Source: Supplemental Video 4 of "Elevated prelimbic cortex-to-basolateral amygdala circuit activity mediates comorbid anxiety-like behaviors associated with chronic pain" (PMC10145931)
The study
The authors use a mouse model of neuropathic pain, spared nerve injury (SNI) surgery, and ask how prelimbic cortex (PrL) neurons with different projection targets relate to pain sensitivity and anxiety-like behaviour.

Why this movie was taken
It is part of the repeated in-vivo two-photon imaging of spontaneous activity in PrL neurons that project to the lateral/ventrolateral periaqueductal gray (l/vlPAG), in a head-fixed awake SNI mouse. A retrograde AAV carrying the calcium indicator GCaMP6s (brighter when calcium rises) was injected into the l/vlPAG, and the PrL was viewed through an implanted microprism. The signal is shown in greyscale. Three panels play side by side: BL (baseline, before surgery), 1W and 2W (1 and 2 weeks after surgery). The printed clock runs from 00:00 to 04:59, read as minutes:seconds, about 1 s per frame. No scale bar is visible. Other videos show sham mice and another projection group.

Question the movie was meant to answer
What is the spontaneous calcium activity of these neurons at each of the three time points, and does it differ between them?

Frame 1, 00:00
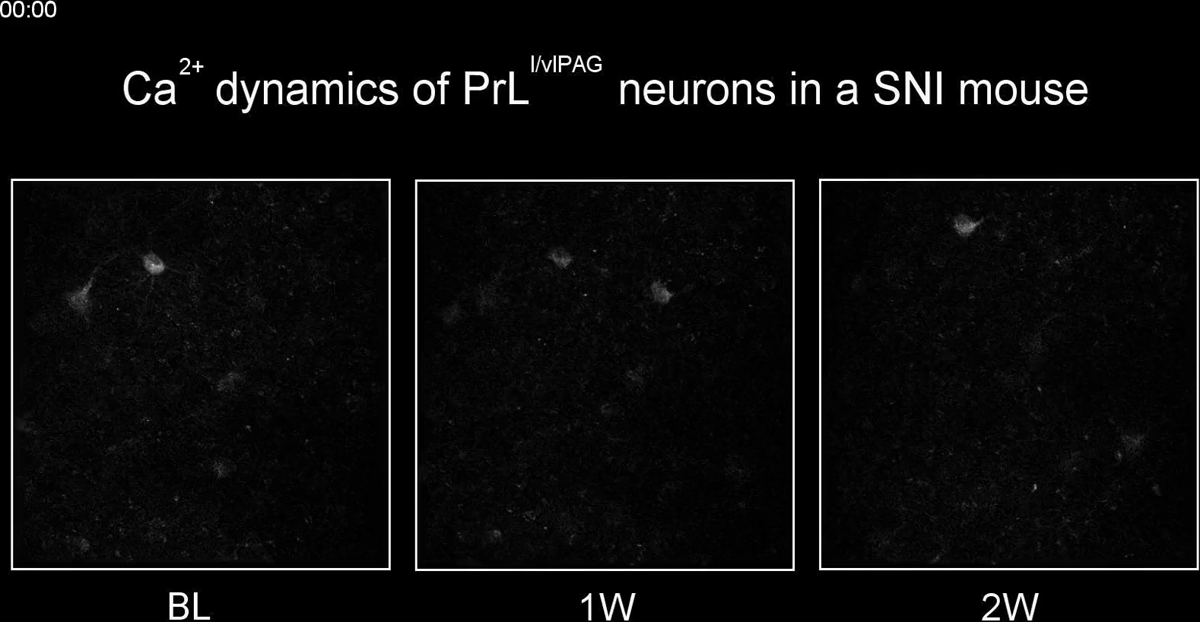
The labelled cells are prelimbic neurons whose axons reach the lateral/ventrolateral periaqueductal gray: the retrograde AAV enters at those terminals, so GCaMP6s marks this output pathway rather than the whole cortex. From other work, such cells are mostly deep-layer, glutamatergic pyramidal neurons, and their periaqueductal targets act through the brainstem to suppress or facilitate spinal pain signals (PMC7895525). Firing opens voltage-gated calcium channels, and the indicator turns bursts of spikes into brightening that decays over about a second or more, so single spikes may be missed. Spared nerve injury leaves lasting abnormal input from the damaged nerve, and the experiment asks whether this shifts the pathway's spontaneous activity over two weeks in an awake animal.

At this moment most of the population is quiet or only weakly fluorescent. At baseline two somata stand out, with fine dendrites visible; at 1W two are clear and others faint; at 2W one is bright and another dim. Landmarks align closely between BL and 1W, and less well at 2W, where the same tissue seems displaced by about a tenth of the field; the bright 2W cell then lies where an upper BL/1W soma does. The sessions therefore probably share cells, though perhaps not the same depth. A bright soma could have high calcium, more indicator or better focus, so one frame cannot rank activity between sessions; the coming transients must do that.

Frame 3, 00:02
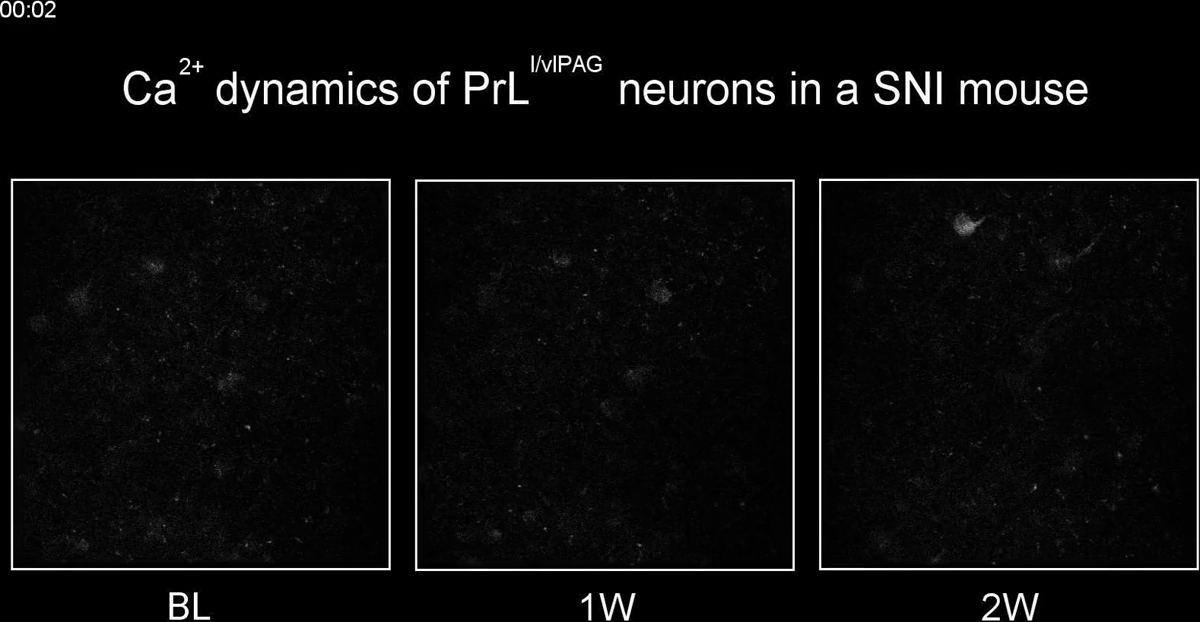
The two bright baseline neurons were caught at the end of a calcium transient. Both somata dim, the brighter one mostly within the first second, and their dendrites fade while fainter neighbours stay about as visible. That selectivity argues against a whole-field focus shift and shows that much of their initial brightness was raised calcium, not just extra indicator. Probably a spike burst had ended, and pumps and exchangers were clearing calcium as GCaMP6s released it.

At 1W the two clear somata also dim, less steeply. At 2W one cell's signal falls as others' rise: the dim soma lower in the field fades, the bright one dips and then brightens, and a second neuron with its dendrite emerges by 00:02, suggesting new firing there. These cells do not rise and fall together, so activity in this pathway looks sparse and cell-specific. The sessions were recorded separately, so their timing cannot be compared, and two seconds cannot show an injury effect.

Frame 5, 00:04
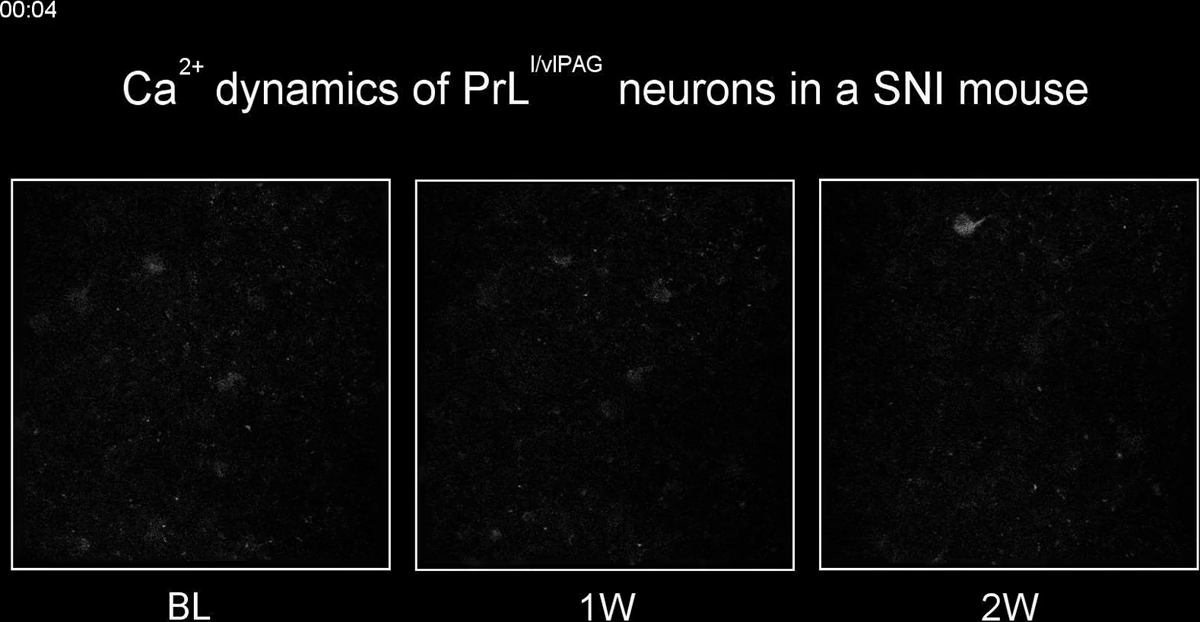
The second 2W neuron's brief calcium rise ends here: its soma and dendrite fade at 00:03 and are barely distinguishable by 00:04. A transient this short fits a few spikes or a small burst that was not sustained, with pumps and exchangers then clearing calcium, since GCaMP6s typically decays over about a second after weak firing. The brighter 2W neuron does not follow it: the soma and its proximal dendrite dim at 00:03, then partly recover by 00:04. Because one cell recovers while the other keeps fading, a shared focus shift does not easily explain both. The brighter cell's repeated dip and recovery could be renewed spiking on raised calcium, or slight tissue movement in the awake mouse; one-second steps cannot separate these.

At baseline, the neurons that had been active stay near their dim level, with no clear new transient. At 1W, the brighter soma declines further, mostly by 00:04, while its neighbours hold roughly steady.

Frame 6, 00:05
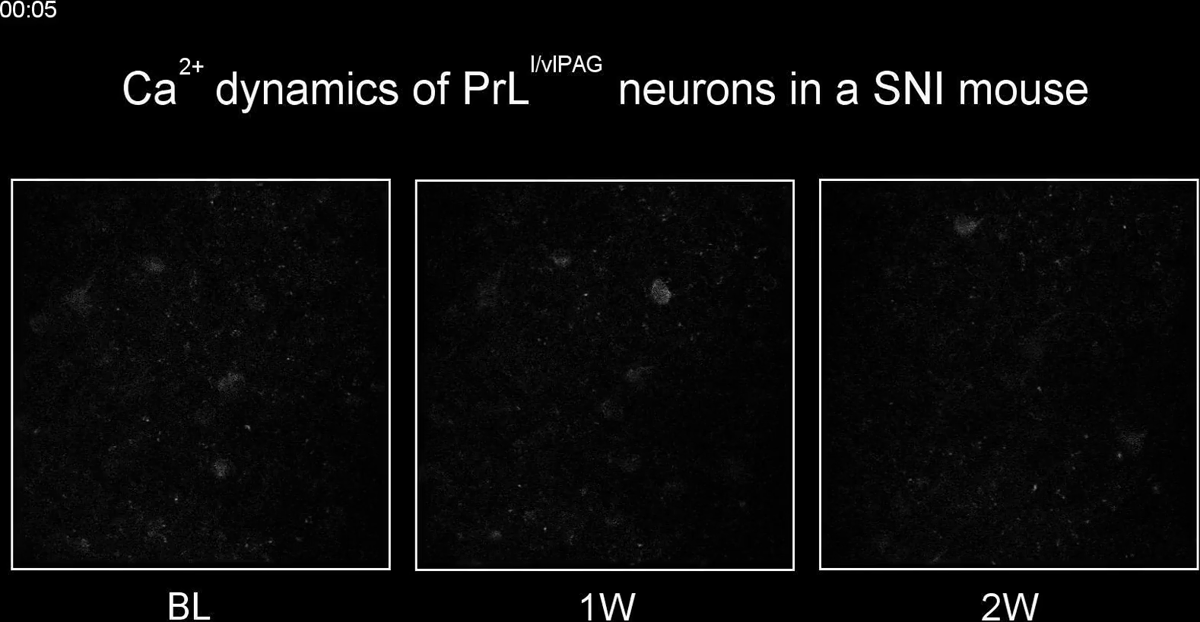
The brighter 1W neuron fires again: its soma had declined since 00:00, was faint at 00:04 and stands out sharply one second later, while the other 1W somata barely change. A probable cause is a short spike burst that opened voltage-gated calcium channels, since GCaMP6s rises within a few hundred milliseconds but decays more slowly. A focus shift would be unlikely to brighten one cell so selectively. The renewed rise to about its opening level suggests that this cell bursts repeatedly.

At baseline, a lower soma brightens modestly while the neurons active at the start stay dim, so a different cell probably carries the activity now. At 2W, the brightest neuron loses signal in both soma and proximal dendrite, so its recovery at 00:04 was brief, whether from a few spikes or from movement. The 2W soma lower in the field, dim at 00:00, is visible again, perhaps with a weak calcium rise. Each session thus shows activity passing between individual cells rather than a shared population burst, but one second still says nothing about an injury effect.

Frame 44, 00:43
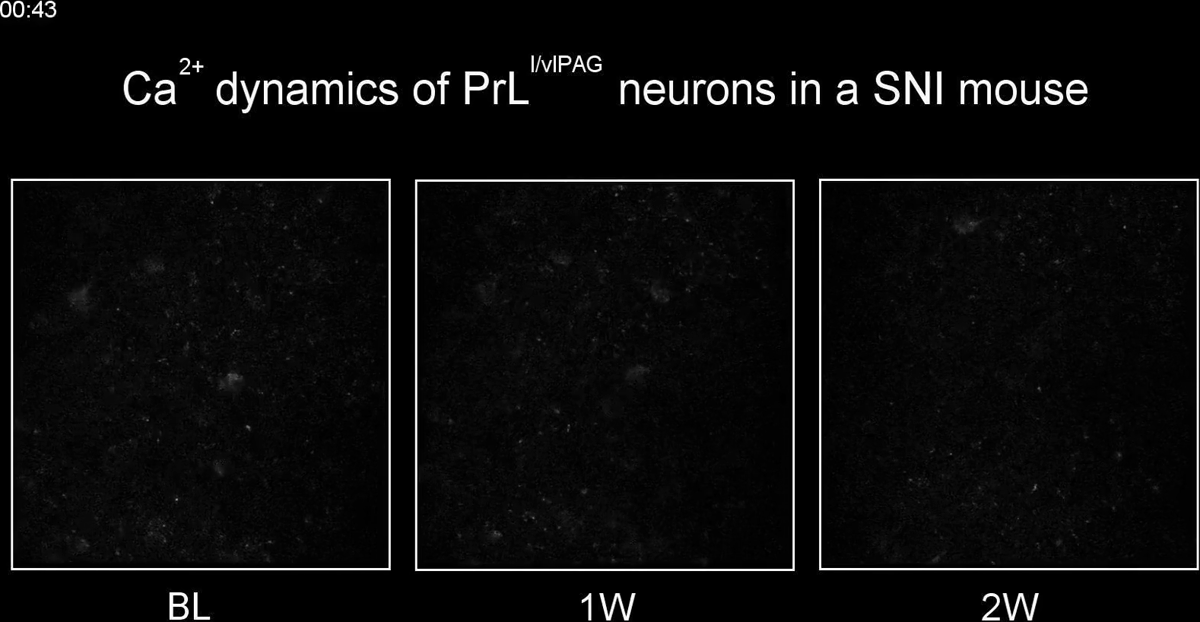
Baseline neurons fire in a loose cluster around 00:22. The upper-left neuron is bright from 00:21 to 00:23, a lower soma and one near the right edge join at 00:22, then an upper-right soma (00:23–00:26) and a left-of-centre neuron (to 00:27) follow. Shared input or a change in the animal's state could recruit several pathway cells within seconds. However, video compression nearly freezes the background from about 00:16 to 00:35, so weak events are lost there and a tissue shift would go unnoticed. Outside it firing is sparse: the mid-field neuron rises at 00:13 and 00:42, and a lower-left soma flares at 00:36.

The 1W neuron that lit up at 00:05 is back down by 00:07, as expected after a short burst, and flares again at 00:31. At 2W, a process at the lower edge lights up for about one second at 00:11, probably a dendrite of a cell mostly outside the field. The upper 2W neuron rises at 00:13 and again between 00:32 and 00:37. It remains visible between events, so part of its brightness is probably resting indicator. No injury-related difference can be judged yet.

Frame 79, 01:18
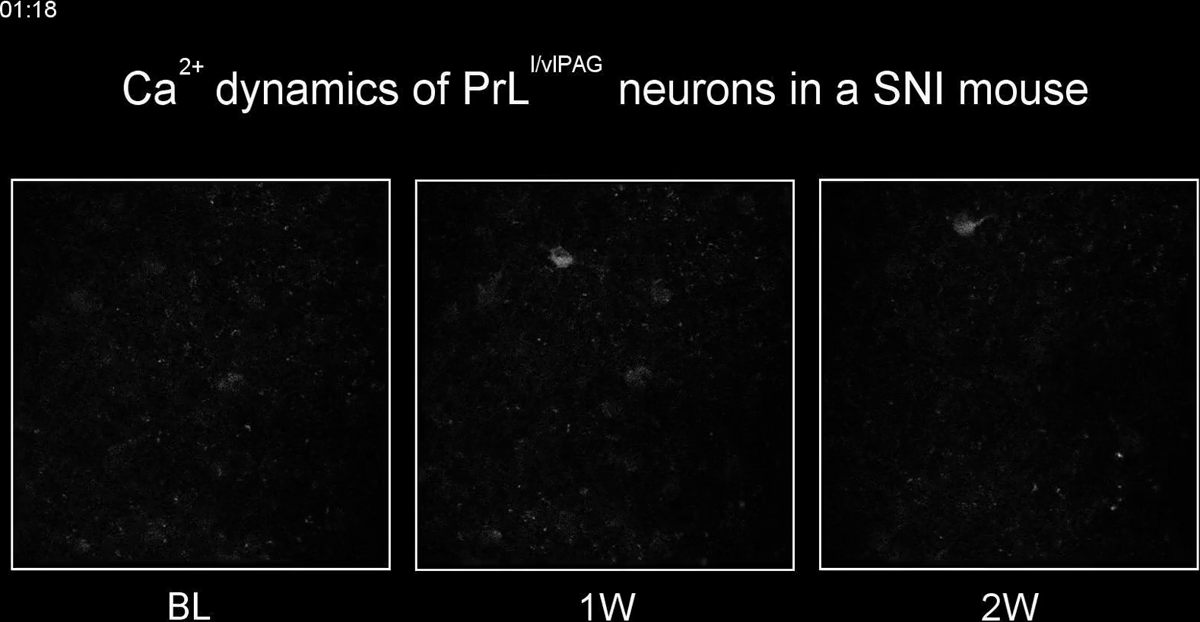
The pathway is sparsely active, with individual neurons taking brief turns above a dim population. At baseline, the mid-field neuron brightens at 00:55 and flares strongly at 00:57, most of it gone a second later; the upper-left neuron and a lower soma rise together at 01:03. At 1W, a soma near the lower edge flares at 00:49 and is dim by 00:52. An upper 1W soma, faint until 01:17, is bright at 01:18 while its neighbours barely change, which suggests a fresh spike burst rather than a focus shift.

The upper 2W neuron bursts alone at 01:04. At 01:15–01:16 it is bright again, with a thin process below it and the low-right soma also lit, so more than one 2W cell can be active together. It dips at 01:17 and is bright at 01:18. Small spots lower in that field become up to several-fold brighter in one step at 01:17 and stay so, while others fade, so the imaged depth probably changed there. The dip at 01:17 may therefore not mark a pause in firing.

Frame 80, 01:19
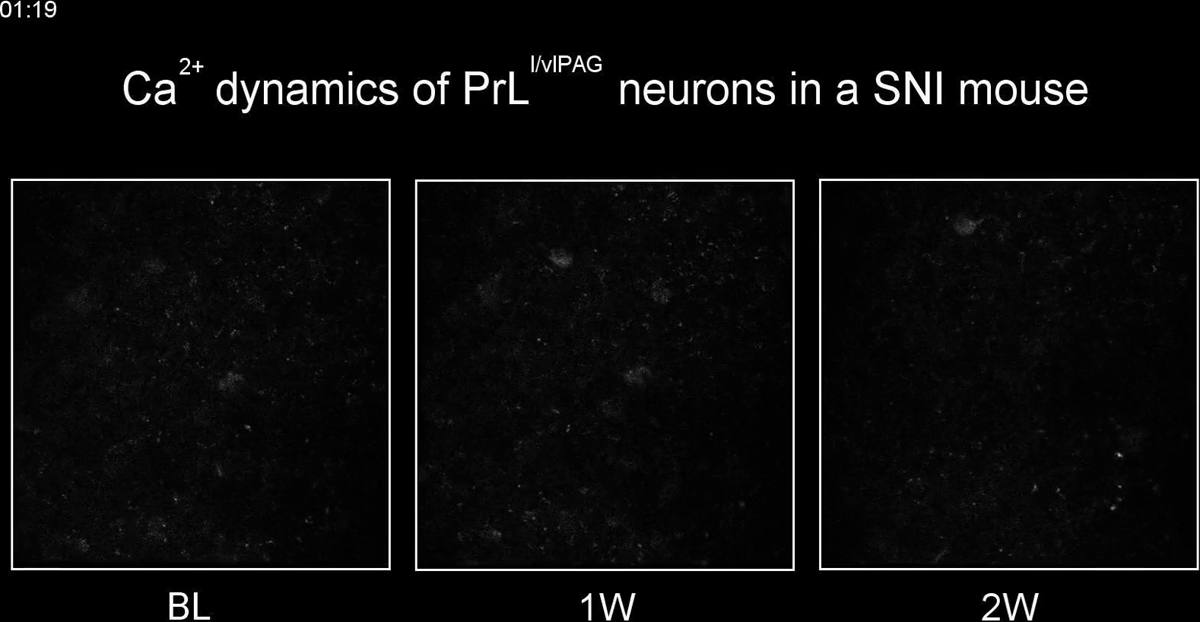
The 1W neuron that stood out at 01:18 is already clearing its calcium: its soma loses about half its signal within a second but stays above its faint level before the burst, while its neighbours hold steady. So the spike burst has probably ended or slowed, and the remaining glow would be calcium still being pumped out and GCaMP6s releasing it slowly. At its brightest the soma had a darker centre, as expected if the indicator fills the cytoplasm but is largely kept out of the nucleus.

The upper 2W neuron also dims in soma and dendrite, so its latest rise was brief. The bright spots lower in that field do not follow this cell. Having appeared together at 01:17, they probably mark a changed imaging depth, so cell brightness at 2W is not strictly comparable with that a few seconds earlier. A very faint soma beside them is near the noise.

At baseline the mid-field neuron shows no clear transient. The two declines come from separate recordings, so their coincidence means nothing biologically.

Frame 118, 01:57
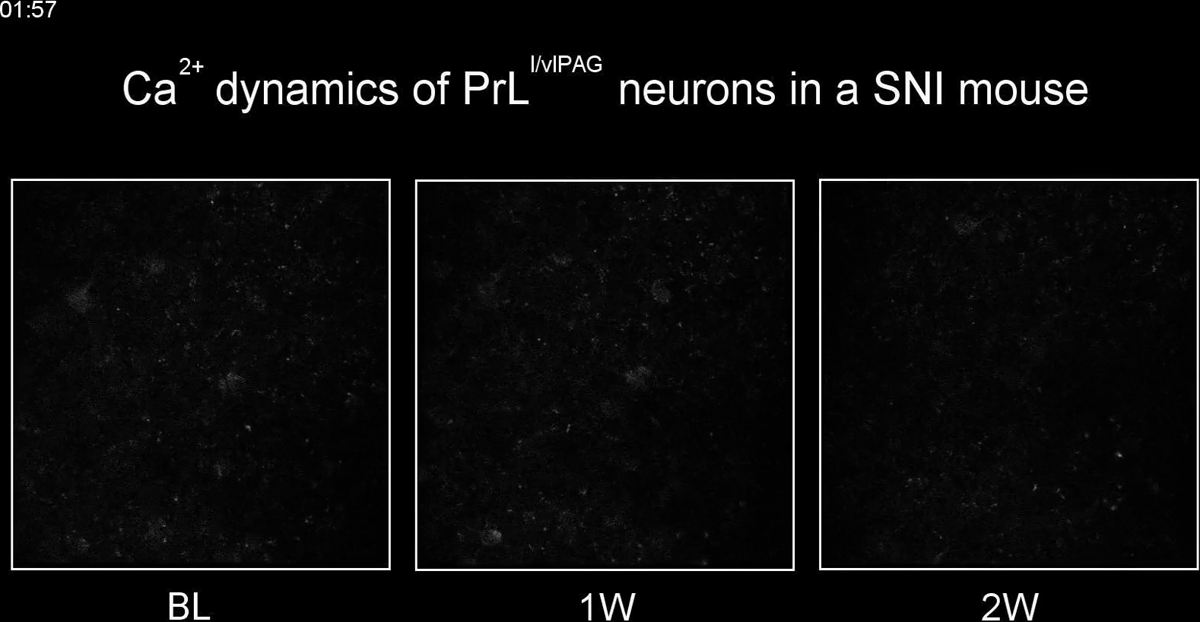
Small groups of neurons fire together for about a second, among single-cell bursts. At 1W, an upper-right soma flares at 01:25–01:26, a lower-edge soma rises from 01:33 and the mid-field neuron to 01:36, both over several seconds, so spiking probably repeats. At 01:45 the upper-right soma flares with an upper, a far-left and a corner soma, and at 01:49 again with the far-left one. Fine landmarks hold, so tissue movement is unlikely; shared input or a passing arousal change could explain such brief recruitment. The lower-edge soma rises again at 01:54.

Baseline neurons do the same: an upper and the far-left soma flare together at 01:20, and the upper-left, right-edge and lower cells at 01:45. The mid-field neuron bursts at 01:27 and 01:33 and stays modestly raised to 01:42.

The upper 2W neuron is mostly faint, with a weak rise at 01:39 and a clear burst at 01:50. The spots that appeared at 01:17 slowly fade, as expected if the tissue drifts back toward its earlier depth, so part of this quiet may be poorer focus rather than less firing.

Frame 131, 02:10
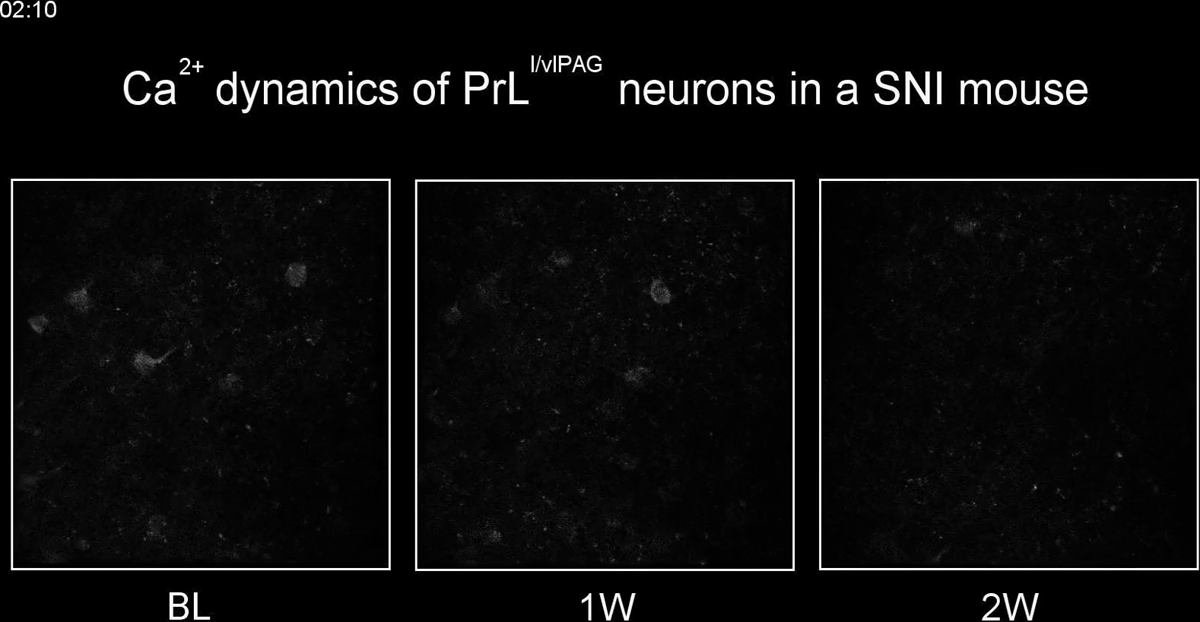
Baseline neurons fire in near-coincidence just as the tissue begins to move. A lower soma and one near the right edge brighten at 02:08 while fine landmarks hold, so these are probably real calcium rises. At 02:09 the far-left and upper-left neurons flare, and at 02:10 an upper-right soma and the left-of-centre neuron with its dendrite stand out. By then the usual landmark spots have lost about a third of their brightness and the mid-field soma has dimmed, so a depth shift is probably bringing the last two cells into view. The left-of-centre neuron had already begun to rise at 02:05, so it was partly active too. A bout of movement or arousal could both recruit these neurons and displace the brain; in other awake head-fixed mice, motor behaviour shifts the imaged depth by micrometres (PMC7318612).

At 1W, the lower-edge neuron bursts at 02:04 and is down by 02:06. An upper-right soma with a dark centre then flares at 02:10, with a weak rise in the far-left soma.

At 2W, the upper neuron remains faint with no clear transient. Whether this reflects injury, depth or chance remains open.

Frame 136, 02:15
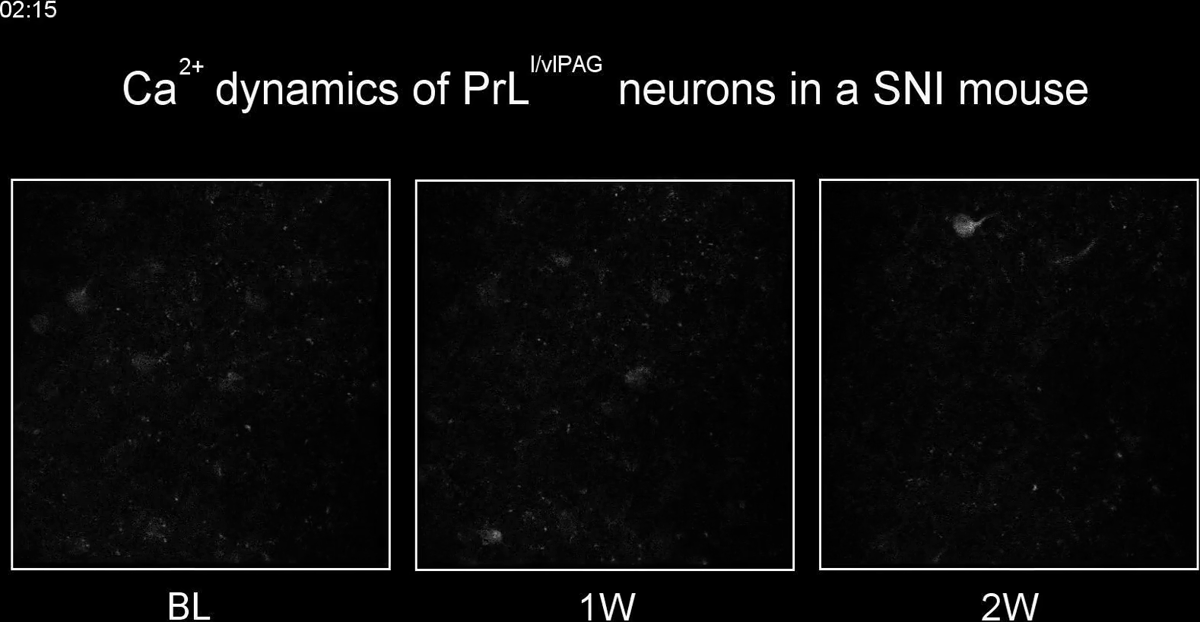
The quiet spell at 2W ends as the upper neuron, faint through 02:13, brightens sharply at 02:14 and further at 02:15, together with its proximal dendrite. The two-step climb suggests spiking that continues past the first burst, with calcium entering soma and dendrite. A process to its right also lights up at 02:15, probably the dendrite of a second cell. The small spots hold steady, so this is unlikely to be refocusing, and the earlier silence was a pause rather than loss of the cell.

The baseline cluster breaks up as the tissue returns to its usual depth. The landmark spots recover from about 60% of normal at 02:11 to full brightness by 02:14, and the upper-right soma disappears in step with them, so its fading is probably mostly refocusing. The left-of-centre neuron and its dendrite stay bright at 02:13, when the spots are nearly back, and then decline slowly; this lag suggests that its calcium really was raised.

At 1W, the dark-centred soma dims by 02:11 as another upper soma flares for about a second with the far-left one. The lower-edge neuron then bursts again at 02:15.

